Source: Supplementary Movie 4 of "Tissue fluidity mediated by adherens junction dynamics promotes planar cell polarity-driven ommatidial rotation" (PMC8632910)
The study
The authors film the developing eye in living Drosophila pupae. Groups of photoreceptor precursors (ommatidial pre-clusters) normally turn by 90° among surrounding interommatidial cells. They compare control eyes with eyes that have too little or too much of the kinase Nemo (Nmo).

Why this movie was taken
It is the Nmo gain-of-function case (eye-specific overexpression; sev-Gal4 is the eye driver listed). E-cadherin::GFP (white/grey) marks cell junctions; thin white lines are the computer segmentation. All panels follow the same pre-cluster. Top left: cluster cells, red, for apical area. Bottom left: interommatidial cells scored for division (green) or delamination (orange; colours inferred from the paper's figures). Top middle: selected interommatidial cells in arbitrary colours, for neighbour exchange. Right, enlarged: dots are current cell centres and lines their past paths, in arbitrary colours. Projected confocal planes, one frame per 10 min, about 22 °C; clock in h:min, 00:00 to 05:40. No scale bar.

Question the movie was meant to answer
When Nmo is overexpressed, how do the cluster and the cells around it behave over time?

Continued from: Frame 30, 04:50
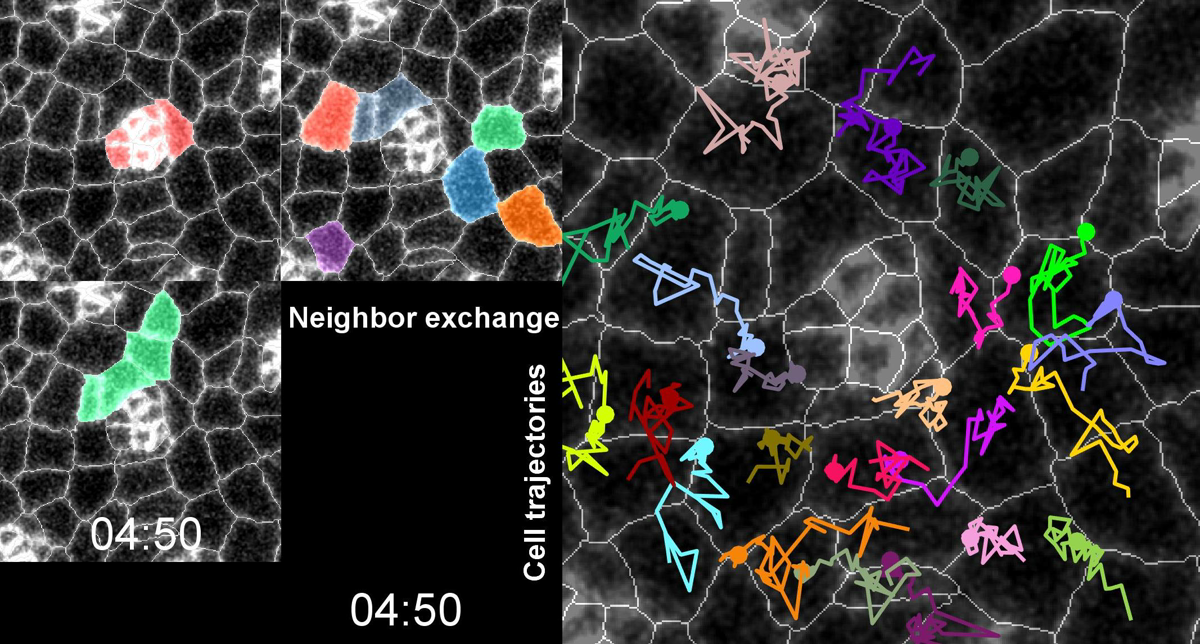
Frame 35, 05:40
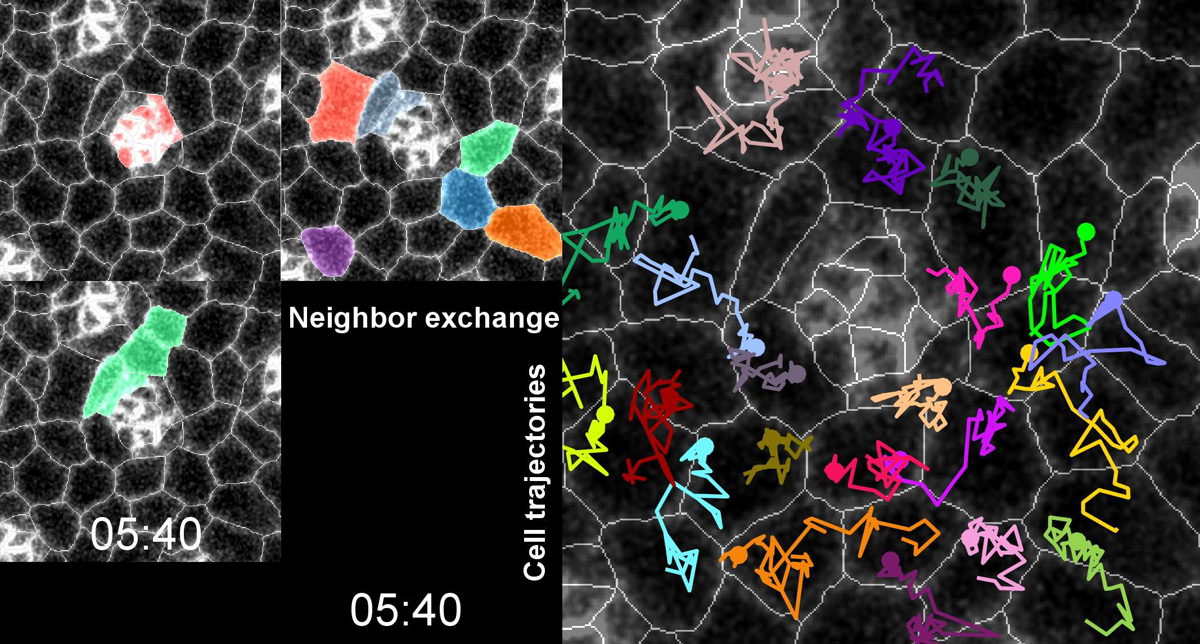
The pre-cluster now constricts its apices and completes a small counterclockwise turn while the tissue around it quietens. By 05:30 it covers about two thirds of its starting apical area. The broad pair has shrunk to less than half its initial size, and only the outermost member keeps a wide apex. E-cadherin signal over the cluster is roughly 30% above the start, with no change in the surrounding field, so the junctions are becoming denser, at least partly because the apices are packed closer together.

All three pairs of cells within the cluster now agree on direction: after 05:00 the axes lie about 20° counterclockwise of vertical, against about 0° in the first hour. The outermost member has moved the same way, to a steeper bearing. The turn is modest and arrives mostly late.

One apex is swollen at 05:00 at the edge of the field, but none presses on the cluster. The three selected cells on the far flank remain connected, and the border that had narrowed almost to a point lengthens by 05:40. Across the cluster, the large selected cell broadens while its smaller neighbours narrow. One path below the cluster ends by 05:20; delamination is possible, but so is loss of tracking.

Cells in the ring do not circulate: those still tracked average no net movement around the cluster, with individuals going both ways.

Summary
The pre-cluster is a group of eight cells, laid out like R1–R8, held by E-cadherin junctions within an interommatidial sheet, so turning requires its neighbours to yield. Here they yield often but without a common direction. Interommatidial cells round up and divide around the cluster (00:50–01:20, 02:20–02:40, 03:40–03:50, and apparently 04:00–04:40). Each swelling flattens adjacent cells, which re-expand within 10–20 min. The cluster's outermost member swings clockwise until 02:20, then back counterclockwise to the end. At 03:40 mitotic pressure stretches the cluster obliquely, and it recoils by 04:00.

Two unscored cells shrink away by 02:40 and 02:50, and two selected neighbours meet where the first was lost. The scored delaminating cell fluctuates for three hours, then disappears between 03:10 and 03:20. After 04:10 the cluster constricts, reaching about two thirds of its starting apical area by 05:30, with stronger E-cadherin signal.

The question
With Nemo overexpressed, this cluster changes shape repeatedly, constricts and turns only a little. Axes through three pairs of its cells lie near 0° in the first hour and about 20° counterclockwise after 05:00, with most of the change late. Neighbours do not circulate: tracked cells average no net movement around the cluster. The 03:40–04:00 sequence shows that part of an apparent tilt can be passive.

The paper's control cluster, measured the same way, constricts similarly but turns about 35° overall, and about 45° from 01:00 to 05:30, steadily and in the same sense. So turning here looks slower and less regular. This is one cluster per genotype, and the two may differ in age: the eight cells are already joined here at 00:00, while the control is still recruiting. Normal rotation is fast at first and slower later (PMC6731590), so stage alone could explain part of the difference.

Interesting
First, mitotic neighbours deform the cluster reversibly (03:40–04:00). Rotation may have to proceed against this mechanical noise. The deformation is clear; its effect on rotation is a guess. Blocking mitosis with string/Cdc25 RNAi while measuring cluster angle would test it.

Second, interommatidial cells seem to leave in two ways. The unscored pair shrinks over 20–30 min, similar to the roughly 30 min extrusions of the pupal notum (PMC9233712), while the scored cell vanishes within 10 min from a broad apex. Confidence is moderate, because the interval could hide steps. Faster imaging with myosin and caspase reporters would show whether death precedes loss.

Third, most of the turn coincides with the late constriction (04:50–05:40). Constriction might help the cluster turn as a unit, or remodelling within the shrinking cluster might shift its axes without true rotation. The timing is clear but the link is a guess. Tracking angle and area in many age-matched control and Nemo clusters, with laser cuts at the cluster's edge, would distinguish these.

